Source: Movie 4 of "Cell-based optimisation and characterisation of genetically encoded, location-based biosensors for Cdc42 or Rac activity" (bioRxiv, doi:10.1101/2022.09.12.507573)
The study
The authors build and test single-colour fluorescent sensors for Rho GTPases. Each sensor is a GTPase-binding domain fused to a fluorescent protein, and is read by where it sits in the cell: it is designed to be cytosolic when its GTPase is inactive and to bind the GTPase where it is active.

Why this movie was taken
To image a Rho and a Cdc42 sensor in the same cells. Spinning disk images of HEK293T cells; the paper's matching figure marks two cells. Three stacked panels show the same field: top, YFP-FKBP-ITSN1(DHPH), the activating domain of a Cdc42-specific exchange factor; middle, Rho sensor mTurquoise2-3xrGBD; bottom, Cdc42 sensor dimericTomato-WASp(CRIB). A non-fluorescent membrane anchor (Lck-FRB) is also expressed; rapamycin links FKBP to FRB. Grey scale is inverted, so darker means brighter signal. Human α-thrombin (2 U/ml), used to activate endogenous Rho, is added first, then 100 nM rapamycin; labels mark the additions. Clock in min:s, 00:00 to 10:00, 31 frames (about 20 s apart). No scale bar is visible.

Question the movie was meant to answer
Where is each sensor located before and after each addition, and how do the two sensors compare within the same cell over time?

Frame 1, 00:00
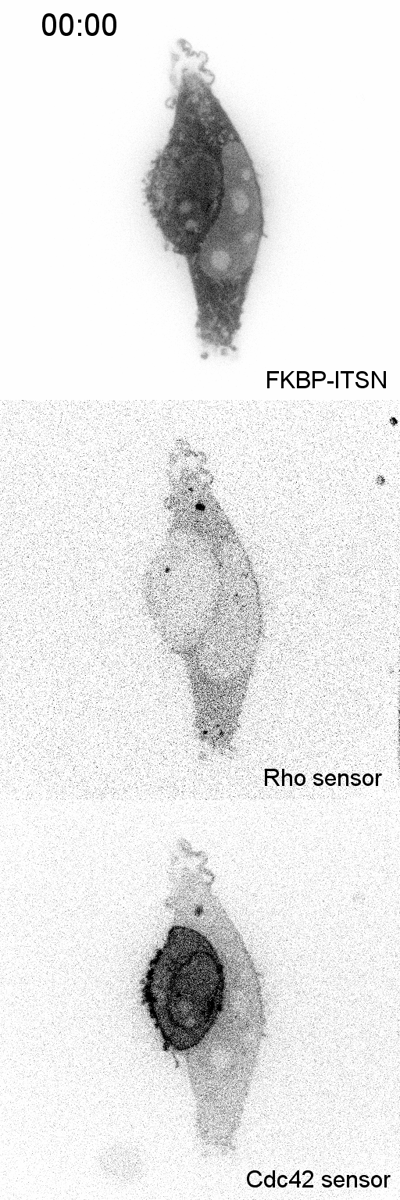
Two touching HEK293T cells carry reporters for two GTPase switches, Rho and Cdc42. Exchange factors load these GTPases with GTP at membranes, and each sensor's binding domain should then leave the cytosol and gather there. Thrombin, known from other work to signal through PAR receptors and G proteins to RhoGEFs, will test endogenous Rho. Rapamycin will then tether the ITSN1 DHPH domain to Lck-FRB at the plasma membrane, bringing this Cdc42 activator to its substrate.

Nothing has been added yet. In the elongated cell, FKBP-ITSN1 is mainly cytoplasmic and weaker in the nucleus, where nucleoli stand out as pale gaps. Its Rho sensor is also diffuse in the cytoplasm and lower in the nucleus, with no clear edge enrichment, which fits low Rho activity. A few bright Rho-sensor spots are probably aggregates or vesicles. Its Cdc42 sensor is faint and spread through cytoplasm and nucleus.

The rounder neighbour differs: it holds far more Cdc42 sensor, already concentrated at its ruffled edge and around the nucleus, while its Rho sensor is very weak. Cdc42 is probably partly active there already, perhaps because untethered ITSN1 has some activity, although high sensor expression may contribute. The elongated cell therefore offers the cleaner baseline.

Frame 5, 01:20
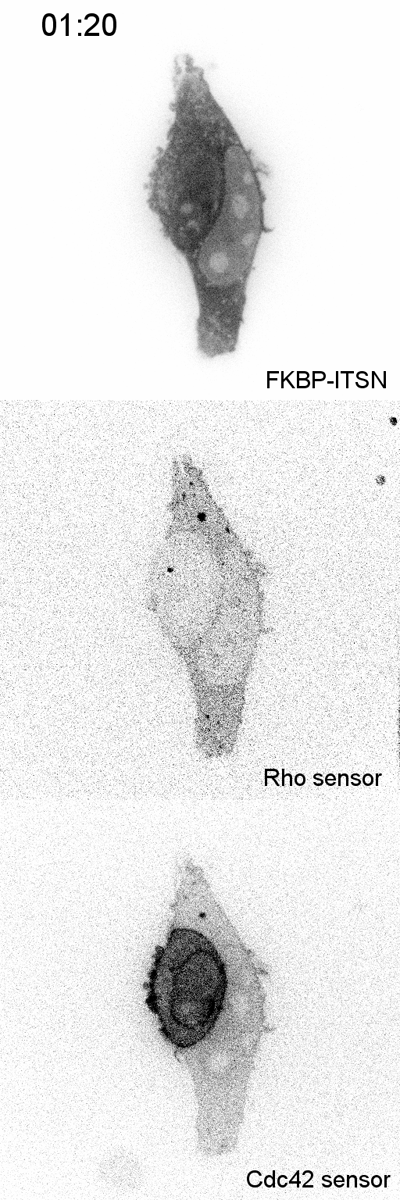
Both cells are still at baseline, with no addition label yet, and neither GTPase shows a sustained change in activity. The elongated cell keeps its Rho sensor diffuse in the cytoplasm and its Cdc42 sensor faint and diffuse. FKBP-ITSN1 remains cytoplasmic there, as expected while nothing links it to Lck-FRB.

The cell surface is nevertheless active. The elongated cell gradually withdraws the lacy protrusions at its upper tip and trims its lower end, while small, thin protrusions extend from its side beside the nucleus. This is probably ordinary local actin remodelling, perhaps involving GTPase activity too small or brief for these sensors to resolve. The rounder cell's edge also ruffles, and its Cdc42 sensor stays enriched there and around the nucleus, so this pattern is a stable starting state.

The brightest Rho-sensor spot near the upper tip coincides with a Cdc42-sensor spot and drifts with it. Such overlap fits a shared vesicle or aggregate, perhaps a lysosome, better than a local patch of active Rho.

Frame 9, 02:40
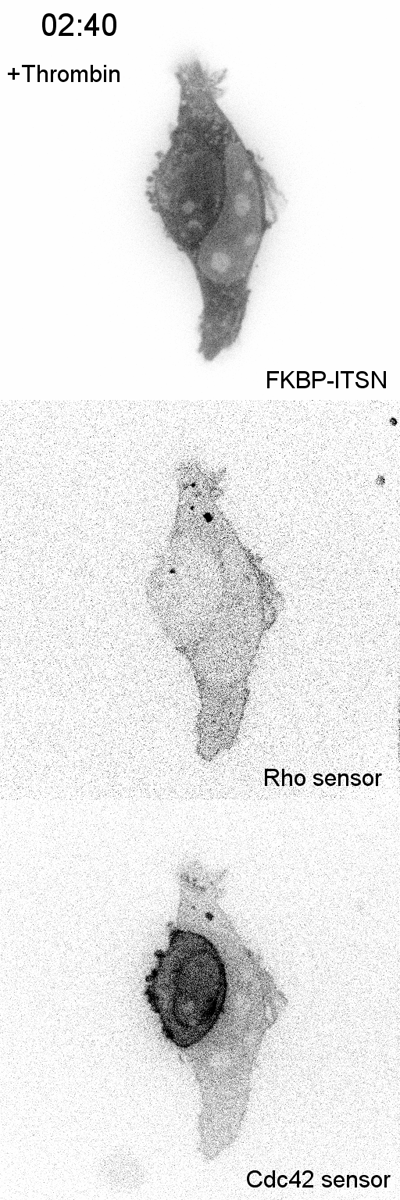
Thrombin, present from 01:40, has probably activated endogenous Rho at the elongated cell's plasma membrane, and the response is fast. The cell's Rho sensor already dims in the lower cytoplasm at 01:40, and by 02:00 it outlines the lower end, with an edge about 1.5 times as bright as the interior where baseline had no enrichment. By 02:40 the lower cytoplasm has lost more than a fifth of its baseline signal, far more than the whole cell has faded, as expected if sensor leaves the cytosol to bind Rho-GTP. The outline along the side beside the nucleus is less clean, and the signal is noisy.

The same cell pushes out a thin, folded sheet beside its nucleus and a ruffled fan at its upper tip, reversing the earlier withdrawal there. Both look like actin-driven protrusions, perhaps thrombin-induced, although this surface was already active. Folded membrane also brightens the other two reporters in the sheet, so the smoother edges are better evidence for Rho activation.

Elsewhere the Cdc42 sensor stays diffuse in this cell and edge-enriched in its neighbour, while FKBP-ITSN1 remains cytoplasmic. The early response therefore favours Rho.

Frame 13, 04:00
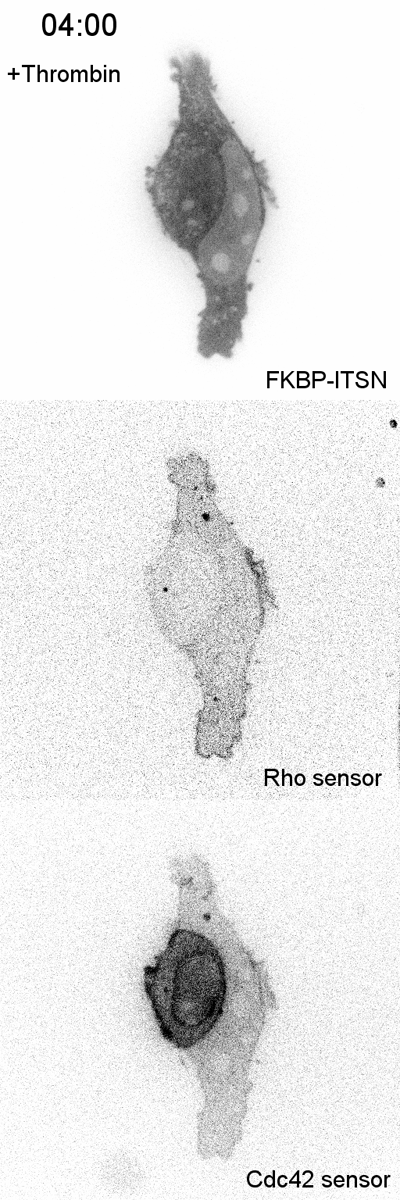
Endogenous Rho activation now appears sustained in the elongated cell. More than two minutes after thrombin, its Rho sensor still outlines the plasma membrane, more clearly around the lower end and along the side beside the nucleus. The cytoplasm stays pale, so sensor is probably still held on membrane Rho-GTP.

The cell surface begins to look contractile. The thin sheet beside the nucleus draws back into a short, folded fringe, the upper fan becomes blunter, and the lower end turns knobbly. A small round bulge appears at the lower tip at 03:20 and is largely gone by 03:40. It resembles a bleb, which in other cells forms when Rho–ROCK–myosin contraction raises pressure beneath weakly attached membrane; that cause is a guess here.

The Cdc42 sensor does not follow the Rho response: it stays mostly diffuse, brightening only in folded membrane. The rounder neighbour smooths some edge ruffles but keeps its enriched rim. FKBP-ITSN1 remains cytoplasmic, awaiting rapamycin.

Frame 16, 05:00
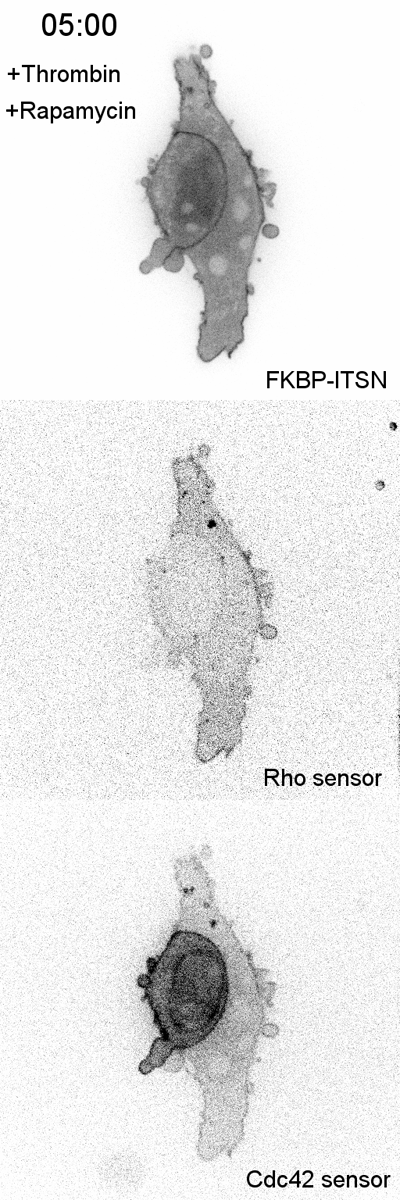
Rapamycin is beginning to link FKBP-ITSN1 to Lck-FRB, carrying the Cdc42 activator to the plasma membrane of both cells. At 05:00, the first rapamycin frame, FKBP-ITSN1 draws a fine outline around both cells and their contact, but the elongated cell's cytoplasm has lost only about a fifth of its signal, so most of the activator is still free. The nuclear pool lags, probably because it must first exit through nuclear pores: the rounder cell's nucleus stands out darker than its cytoplasm.

Blebbing began earlier, under thrombin alone. By 04:20 the elongated cell has round bulges at its side and upper tip, strengthening the case for Rho-driven contraction, and the side bleb has a Rho-sensor rim by 04:40. The rounder cell probably contracts too: a small bulge rich in Cdc42 sensor starts at its lower end by 04:40, before recruitment, and is long by 05:00, when a second bulge appears beside it.

The elongated cell keeps its Rho-sensor outline, slightly weaker at 05:00. Its Cdc42 sensor sharpens a little at the edge while its cytoplasm dips by about a tenth, but the rounder cell's sensor has not shifted from cytoplasm relative to nucleus. Cdc42 activation may just be starting.

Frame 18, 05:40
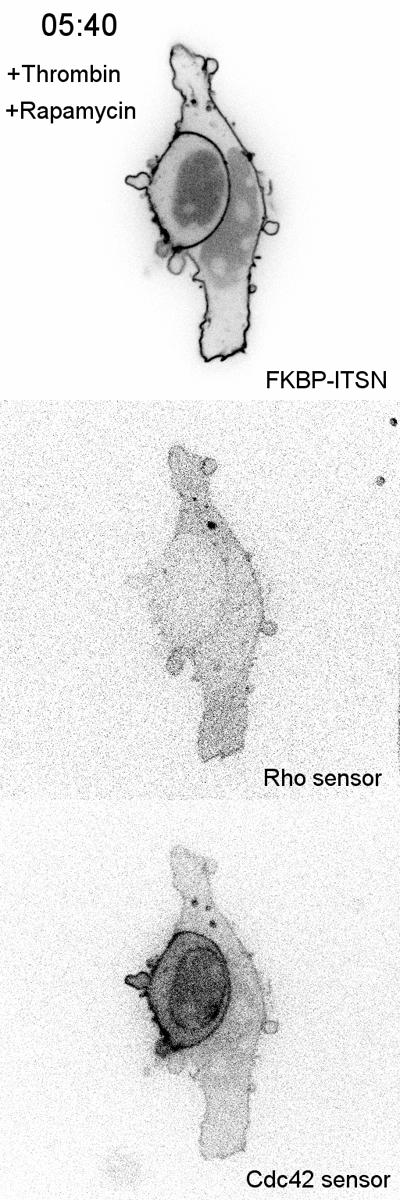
The plasma membrane has now captured most of the cytoplasmic FKBP-ITSN1 in both cells, and Cdc42 is probably responding. Most of the capture happens between 05:00 and 05:20: sharp rims face pale cytoplasm, while both nuclei still hold FKBP-ITSN1, which supports slow nuclear exit as the limit on the rest. FKBP-ITSN1 also joins some Cdc42-sensor spots that were already in the elongated cell's neck, so the anchor probably reached internal vesicles before recruitment.

The clearest Cdc42 response is in the rounder cell. From 05:20 its cytoplasm pales by nearly a fifth while its nucleus hardly changes, leaving a sharper rim. The elongated cell shifts the same way but less strongly.

The Rho sensor moves the other way. In the elongated cell it refills the cytoplasm at both ends and its outline weakens, so Rho-GTP is probably falling. Thrombin signalling may be desensitising, or Cdc42 may oppose Rho; the timing cannot separate these.

Blebbing has not stopped. The rounder cell inflates a bleb on its free side while its long lower bulge breaks up and disappears. The bulge beside that one contains Rho sensor and little Cdc42 sensor, so it probably belongs to the elongated cell.

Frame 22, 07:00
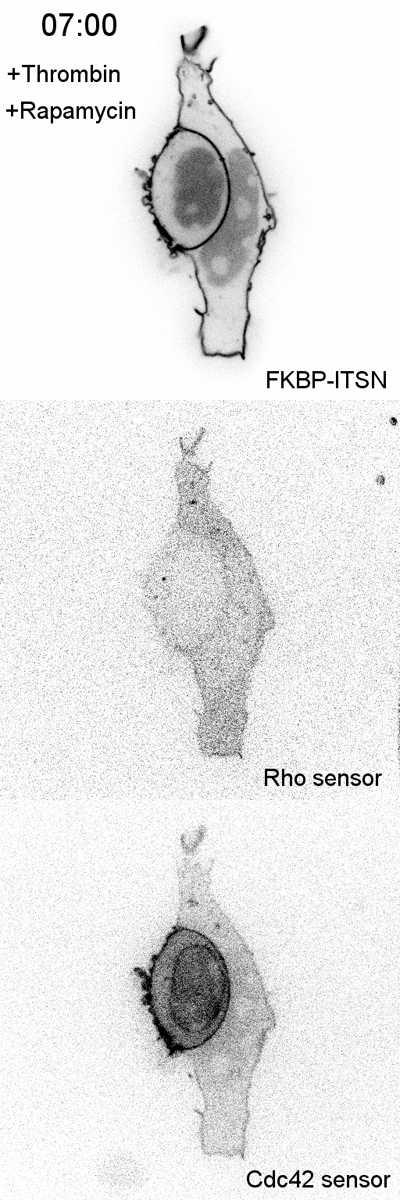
The surface of both cells switches from blebbing to thin, actin-like protrusions, which fits a shift from Rho-driven contraction toward Cdc42 signalling. The elongated cell's side bleb shrinks and gives way by 06:20 to a pointed, folded sheet that spreads along the flank, then flattens by 07:00. Its upper tip sends out a spike at 06:20 that becomes a forked extension, while its lower end loses most of its knobs. The rounder cell's bleb collapses into small ruffles by 06:40. Blebs also retract on their own as actin cortex rebuilds, so falling Rho-GTP alone could explain part of this.

The Rho sensor supports that fall: it stays in the elongated cell's cytoplasm, with little edge outline. The Cdc42 sensor holds a faint edge there and a strong rim in the neighbour, so Cdc42 activity is probably sustained, though folding exaggerates the signal in the new protrusions.

Both nuclei still retain FKBP-ITSN1 two minutes after recruitment, so export is very slow or the protein is held there.

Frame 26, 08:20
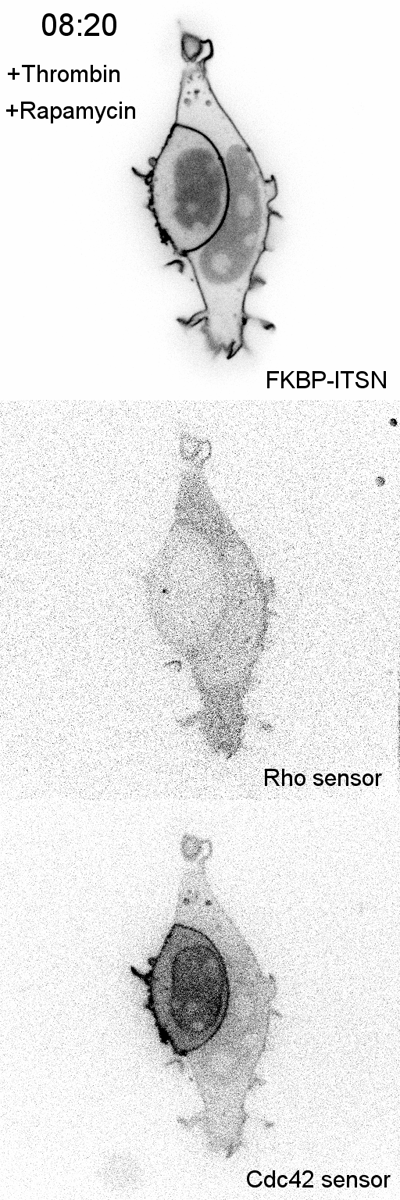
Both cells keep building actin-like protrusions more than three minutes after ITSN1 recruitment, the surface activity expected from sustained Cdc42 signalling. From 07:20, the elongated cell extends thin projections from both sides of its lower end, which lengthen and curl by 08:20. The squared-off lower end itself becomes ragged and tapers. Beside the nucleus, a spike grows into a folded loop, and the rounder cell lengthens a spike on its free side. A curved projection below the cell contact contains Rho sensor and little Cdc42 sensor, so it probably belongs to the elongated cell.

No blebs return and the Rho sensor stays cytoplasmic, consistent with low Rho-GTP. The Cdc42 sensor keeps its strong rim in the neighbour and only a faint edge in the elongated cell, so its readout appears to have plateaued.

FKBP-ITSN1 spots, present in the elongated cell's neck since recruitment, stand out again by 08:00. Some match Cdc42-sensor spots and others have no counterpart. They are probably internal vesicles carrying the anchor; active Cdc42 there remains unproven.

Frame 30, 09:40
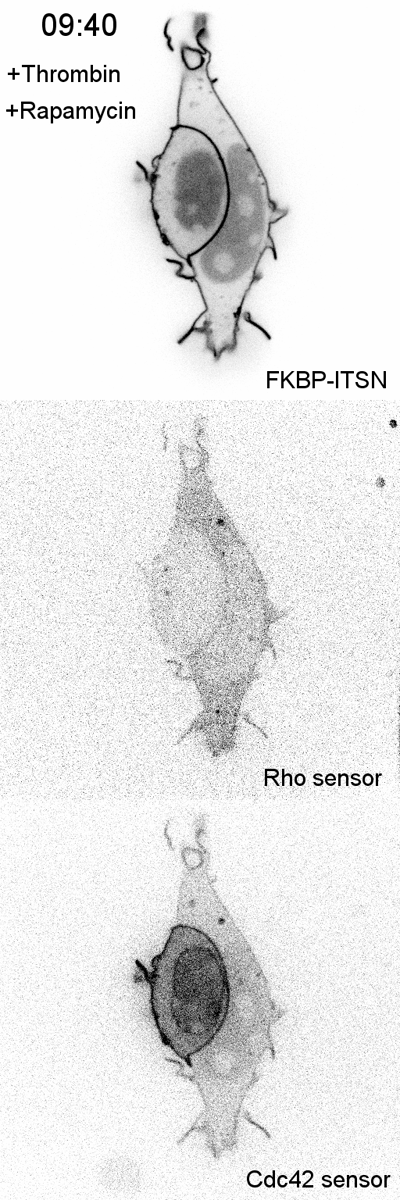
Sustained ITSN1 recruitment continues to accompany remodelling of the surface into thin protrusions, probably through Cdc42-driven actin assembly. The elongated cell straightens and extends its lower projections into slender rods, while new curled processes grow beyond its upper tip from 09:00. Beside its nucleus, the loop collapses and a pointed, folded sheet replaces it by 09:20. The rounder cell's ruffles shrink into a smoother edge, so individual protrusions turn over within tens of seconds even though FKBP-ITSN1 stays at the membrane.

The curved projection below the contact now visibly joins the elongated cell's flank, confirming its owner.

Neither sensor shifts: the Rho sensor stays cytoplasmic, and the Cdc42 sensor keeps its strong rim in the neighbour and faint edge here. Both nuclei still hold FKBP-ITSN1.

The neck's FKBP-ITSN1 spots mostly fade. A spot shared by both sensors appears there at 09:00 without a matching FKBP-ITSN1 spot, again favouring a vesicle or aggregate over local GTPase activity.

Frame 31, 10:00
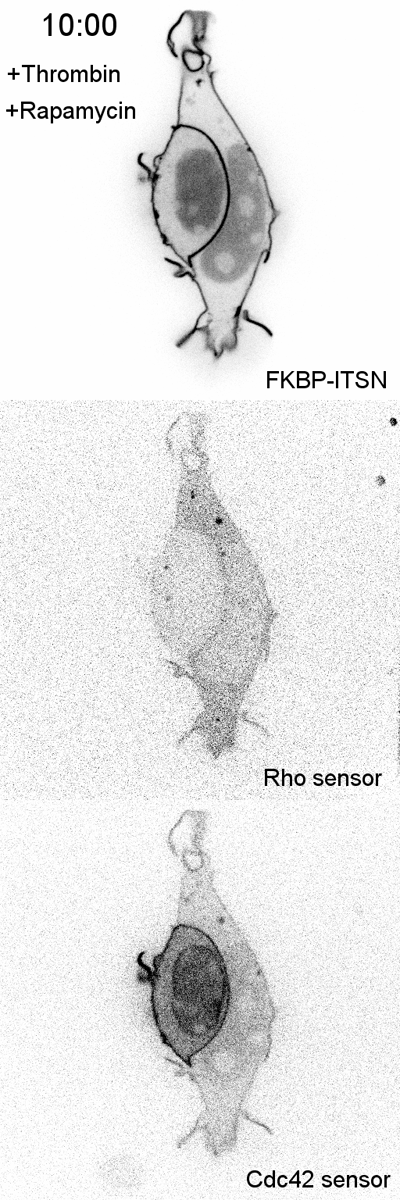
Cdc42 signalling probably still drives surface remodelling five minutes after ITSN1 recruitment, with protrusions turning over rather than building up. Within 20 seconds the elongated cell draws its pointed sheet beside the nucleus back to a small peak, and the projection below it shortens into a hook. Its curved projection near the contact folds into a compact fork, and its upper processes form a larger loop. The rounder cell's spike curls at its tip, while the lower rods persist.

No sensor shifts. The Rho sensor remains cytoplasmic, and the Cdc42 sensor keeps its strong rim in the rounder cell and a faint one in the elongated cell. The rounder cell's nucleus holds more Cdc42 sensor than its cytoplasm, as FKBP-ITSN1 does in both cells, which fits membranes depleting the cytosol while nuclear pools stay behind.

In the elongated cell, then, Rho sensor reached the membrane after thrombin and returned to the cytosol, while Cdc42 sensor shifted modestly after rapamycin. In a HeLa cell from the same study, rapamycin alone also drew this Cdc42 sensor out of the cytosol and left its nuclear pool behind. That cell carried no Rho sensor, so Cdc42 opposing Rho remains unproven.

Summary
Exchange factors load Rho and Cdc42 with GTP at membranes, and each sensor leaves the cytosol to bind its active GTPase. At baseline (00:00–01:20), the elongated HEK293T cell kept both sensors diffuse, while its rounder neighbour already held Cdc42 sensor at its rim and around its nucleus. After thrombin (01:40), Rho sensor outlined the elongated cell by 02:00, and its cytoplasm lost about a quarter of its signal by 03:00. Blebs followed from about 03:20–04:20, probably through Rho-driven contraction. After rapamycin, FKBP-ITSN1 moved to the plasma membrane of both cells, mostly between 05:00 and 05:20, leaving nuclear pools behind. By 05:40 the Rho sensor was refilling the elongated cell's cytoplasm, so Rho-GTP was probably falling. The Cdc42 sensor gained a faint edge there. In the rounder cell its cytoplasm paled from 05:20, leaving a sharp rim, which fits further Cdc42 activation. Blebs gave way to thin, probably actin-based protrusions from 06:20, which kept turning over until 10:00.

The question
The movie answers partly. In the elongated cell, the Rho sensor is cytosolic before thrombin, enriched at the plasma membrane from 02:00 to 05:00, weakening by 05:40, and cytosolic with little edge enrichment from about 06:20 to 10:00. Its Cdc42 sensor stays mostly diffuse after thrombin and gains only a faint edge after rapamycin, from about 05:00. The two sensors therefore respond at different times in one cell, Rho first. The clearer Cdc42 change is in the rounder cell, where cytoplasmic sensor falls by nearly a fifth between 04:40 and 05:40 while the nucleus hardly changes, but its rim was enriched beforehand and its Rho sensor is too weak to compare. In a HeLa cell from the same study, rapamycin alone produced a similar cytosolic loss, about a quarter within a minute. A noisy Rho signal and folded membrane limit judgement.

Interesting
1. The Rho sensor returned to the cytosol soon after ITSN1 recruitment, and blebs then gave way to thin protrusions. Thrombin signalling may be desensitising: in endothelial cells a Rho sensor fell back to baseline about 6 minutes after thrombin [PMC8445605], somewhat later than here. Or Cdc42 may oppose Rho: in HEK293T cells Rac acts through Pak1, an effector it shares with Cdc42, to restrain thrombin signalling to Rho, and Pak1 binds p115-RhoGEF [PMC1769496]. The timing is clear, the cause uncertain. Compare thrombin alone with thrombin plus rapamycin, and with a catalytically dead DHPH domain.

2. Nuclear FKBP-ITSN1 stayed nearly constant for five minutes, within about 6%, while the cytoplasm lost well over half of its pool. Retention is clear; slow export or nuclear binding could explain it. Photobleach the cytoplasm and measure nuclear loss, then add an export signal and repeat the recruitment.

3. The rounder cell's Cdc42 sensor marked a perinuclear ring at 00:00 that weakened gradually but was still faintly visible at 10:00, while a dense patch between the nucleus and the cell contact persisted. Both could reflect active Cdc42 on internal membranes such as the nuclear envelope or Golgi, or overexpressed sensor. I am moderately sure of the weakening and unsure of the cause; focus drift could contribute. Test a CRIB mutant that cannot bind Cdc42, with nuclear-envelope and Golgi markers, across expression levels.

